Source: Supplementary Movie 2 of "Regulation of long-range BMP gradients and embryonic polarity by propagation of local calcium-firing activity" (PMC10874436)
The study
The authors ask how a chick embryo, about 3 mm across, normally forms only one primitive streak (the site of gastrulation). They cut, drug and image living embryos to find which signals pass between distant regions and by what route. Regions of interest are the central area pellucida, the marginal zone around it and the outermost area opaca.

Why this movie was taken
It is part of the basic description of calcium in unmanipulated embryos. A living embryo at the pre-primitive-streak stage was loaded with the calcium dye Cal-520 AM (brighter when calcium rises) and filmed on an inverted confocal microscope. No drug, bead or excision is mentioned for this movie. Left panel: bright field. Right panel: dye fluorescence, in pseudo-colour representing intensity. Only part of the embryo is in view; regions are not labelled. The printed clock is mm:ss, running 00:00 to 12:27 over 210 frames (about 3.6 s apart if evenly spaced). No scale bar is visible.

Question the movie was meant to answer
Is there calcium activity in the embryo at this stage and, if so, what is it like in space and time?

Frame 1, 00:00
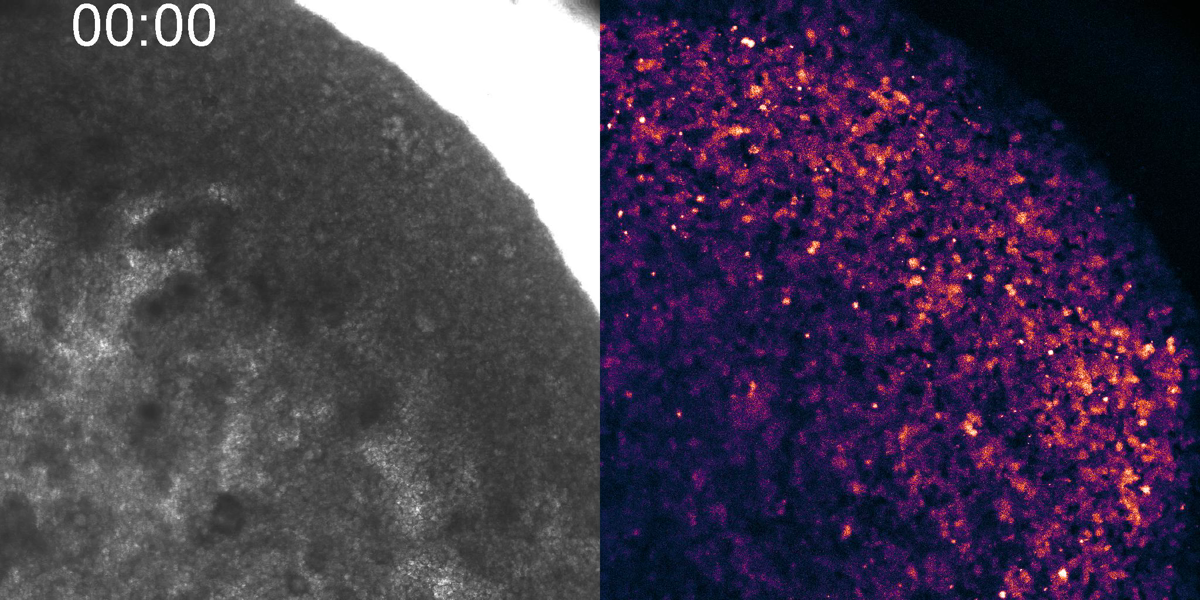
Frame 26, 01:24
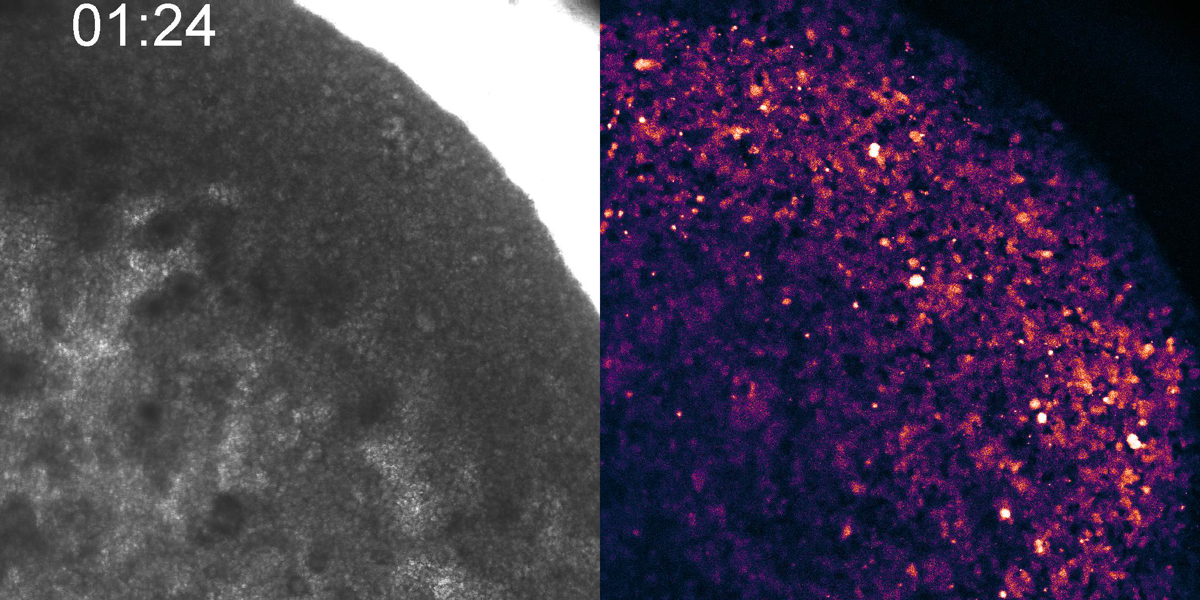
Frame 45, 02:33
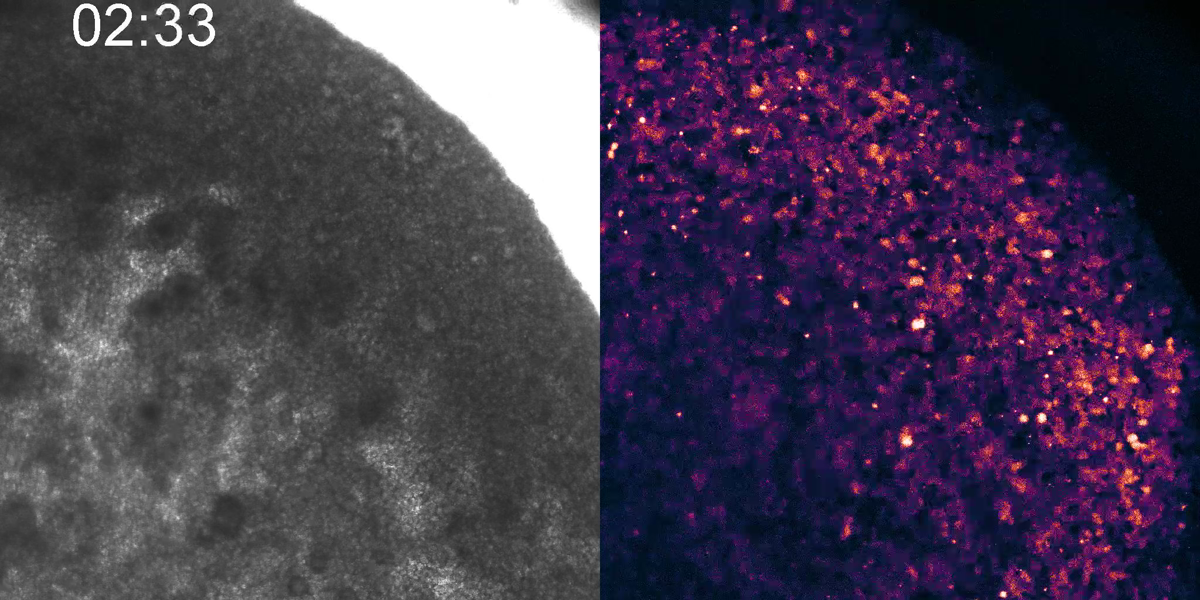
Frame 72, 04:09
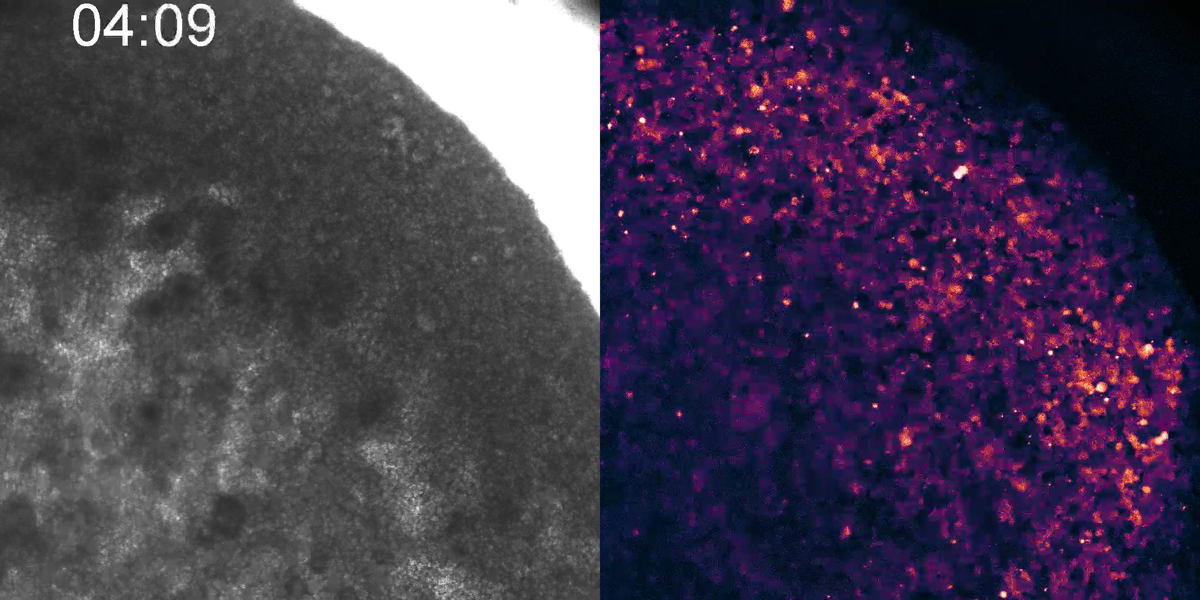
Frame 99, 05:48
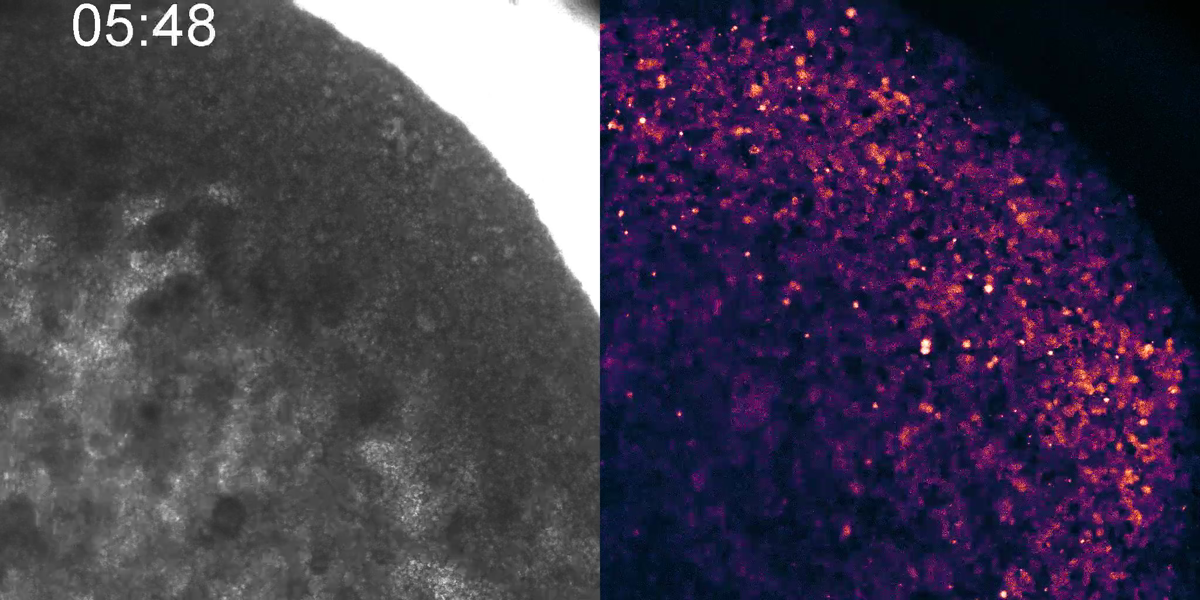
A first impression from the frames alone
Strong sites seem to repeat only after six or more minutes; short repeats look absent. Seen (approximate): first-to-second onset is about 7 min for the mid-band site, 7 min for the outermost lateral pair, 7.5 min for the weaker lateral site, 6.3 min for the inner pair (02:15 then 08:30) and 9.6 min for the outer-band pair. The outer doublet of 03:45 is just brightening at 12:27. A 12-min record should favour detecting short intervals, yet I see no strong site firing twice within 2-5 min. Inference: this suggests a timer or a long refractory state, such as slow store refilling, IP3 receptor recovery or a cell-cycle step, rather than random firing at hot spots.

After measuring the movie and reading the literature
Strong calcium flashes seldom recur within six minutes
In one 12-minute film of a living chick embryo before gastrulation, most strong calcium flashes happened once, and 7 of the 8 pairs of flashes that overlapped in the same cell-sized spot were more than six minutes apart, for a reason the film does not show.

The first reader noticed that bright calcium flashes in this pre-streak embryo return to the same place only after more than six minutes. For strong flashes in this one record the pixels bear that out. The claim does not extend to all cells: in a control embryo of the same paper, 2 of 9 plotted traces repeat after one to two minutes (Fig. 3a-iv), and weaker signals here also repeat sooner.

The embryo hardly drifts and little is saturated. Strong flashes last about 80 s. I compared the footprints of 104 cell-sized flashes without choosing sites by eye. Eight pairs overlap, where random placement gives 0.6. Seven are separated by 383-583 s and one by 50 s; shuffled times would put only 2.5 of 8 beyond 360 s (p=0.001). A pixel count that ignores event pairing shows no re-firing at 267-357 s and an excess from about 390 s. Copies of real flashes inserted at 161-339 s were found in 80-88% of cases. Most flashes are single: 43 of 50 that could be followed for eight minutes did not re-fire.

This is a minimum interval seen in seven sites of one embryo, tested after the fact. It is not a clock. No site flashes three times, and clustering near seven minutes is what a long dead time in a short record would give.

The cause is untested. A refractory state would fit, though the published short-interval traces argue against one shared by all cells. Division is a second candidate. At two sites a round blob is followed by a doublet in the same place, as a mother and two daughters would look. At matched brightness 5 of 7 sites lengthen, but 2 of 7 become rounder, one was already double, shape does not change consistently within flashes, and round early flashes do not predict a second (2 of 17). Bright field does not resolve the cells.

The paper reports mean frequency near 5 mHz and 15 s spikes, and plots some traces, but I found no interval distribution. A reviewer already saw apparent division in this movie, and the authors had not checked it thoroughly. In zebrafish, calcium signals precede division or mark the furrow. The streak-stage movie did not reproduce the interval, and one spot in the GCaMP close-up rose twice within about 2.5 min.

What remains is a modest measurement: strong flashes here rarely recur, and seldom within six minutes.

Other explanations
1. Division-linked pair of flashes (mother, then daughters), 0.3. For: at 280,316 (1.08 to 1.92) and 403,434 (1.12 to 2.02) a round blob is followed by a doublet at matched brightness; in all, 5 of 7 sites lengthen, and many strong flashes are two-lobed. Against: 2 of 7 get rounder (147,275: 1.63 to 1.30; 395,512: 1.42 to 1.03), and 5 of 7 is not significant by a sign test; 308,402 was already double at its first flash; no consistent shape change within events (67 events, late versus null p=0.07; 28 round ones p=0.18); only 2 of 17 early round events had a signal at 345-485 s, as many as at the control lag; bright field does not resolve cells. The required test, a chromatin or membrane marker, cannot be run here.
2. Interphase refractory state in single cells or coupled neighbours, 0.35. For: the gap. Against: published short-interval traces; not directly tested.
3. Chance with few repeats, 0.2: 8 pairs, one embryo, post hoc; shuffle p=0.001.
4. Periodic timer, 0.1: given intervals above 380 s, a chance of 0.47 that any one falls at 380-480 s simply from the record length; no third beat.
5. Compression artefact, under 0.05: frame noise drops after about frame 45, but injected short repeats are detectable.

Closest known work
Nearest: PMC10874436 itself (opened), with individual traces and mean frequencies and the reviewer's division remark; left as new is only the interval measurement for strong flashes in this movie. PMC10751931 (opened): in zebrafish forerunner cells a nuclear calcium flux precedes division by 12.2 +/- 3.86 min, 9 of 10 cells; one flash before division, no paired flashes reported in the passages read. PMC12173237 (opened): successive calcium waves at zebrafish cleavage furrows; large early blastomeres rather than an epithelium. PMC4510484 (opened, passages): rare single-cell spikes in Drosophila gastrula; no refractory or interval hit in my term search. PMC3102083 (not opened, search hit): bridges between zebrafish epiblast cells.

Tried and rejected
Within-event shape test against brightness-scaled images: negative. Round first flash predicting a second: negative, 2 of 17. Lengthening at matched brightness: 5 of 7, not significant. Pair at 224 s (41,147): rejected, displaced 6.6 px and not at the same pixels. Pairs at 135,315 and 63,40: dropped by the overlap criterion; 395,512, earlier set aside by eye, was kept by it. The 50 s pair at 133,125 is kept as the one exception. Bright field: cells not resolved. Period versus minimum interval: not separable. Literature searches for avian mitotic calcium: nothing direct.

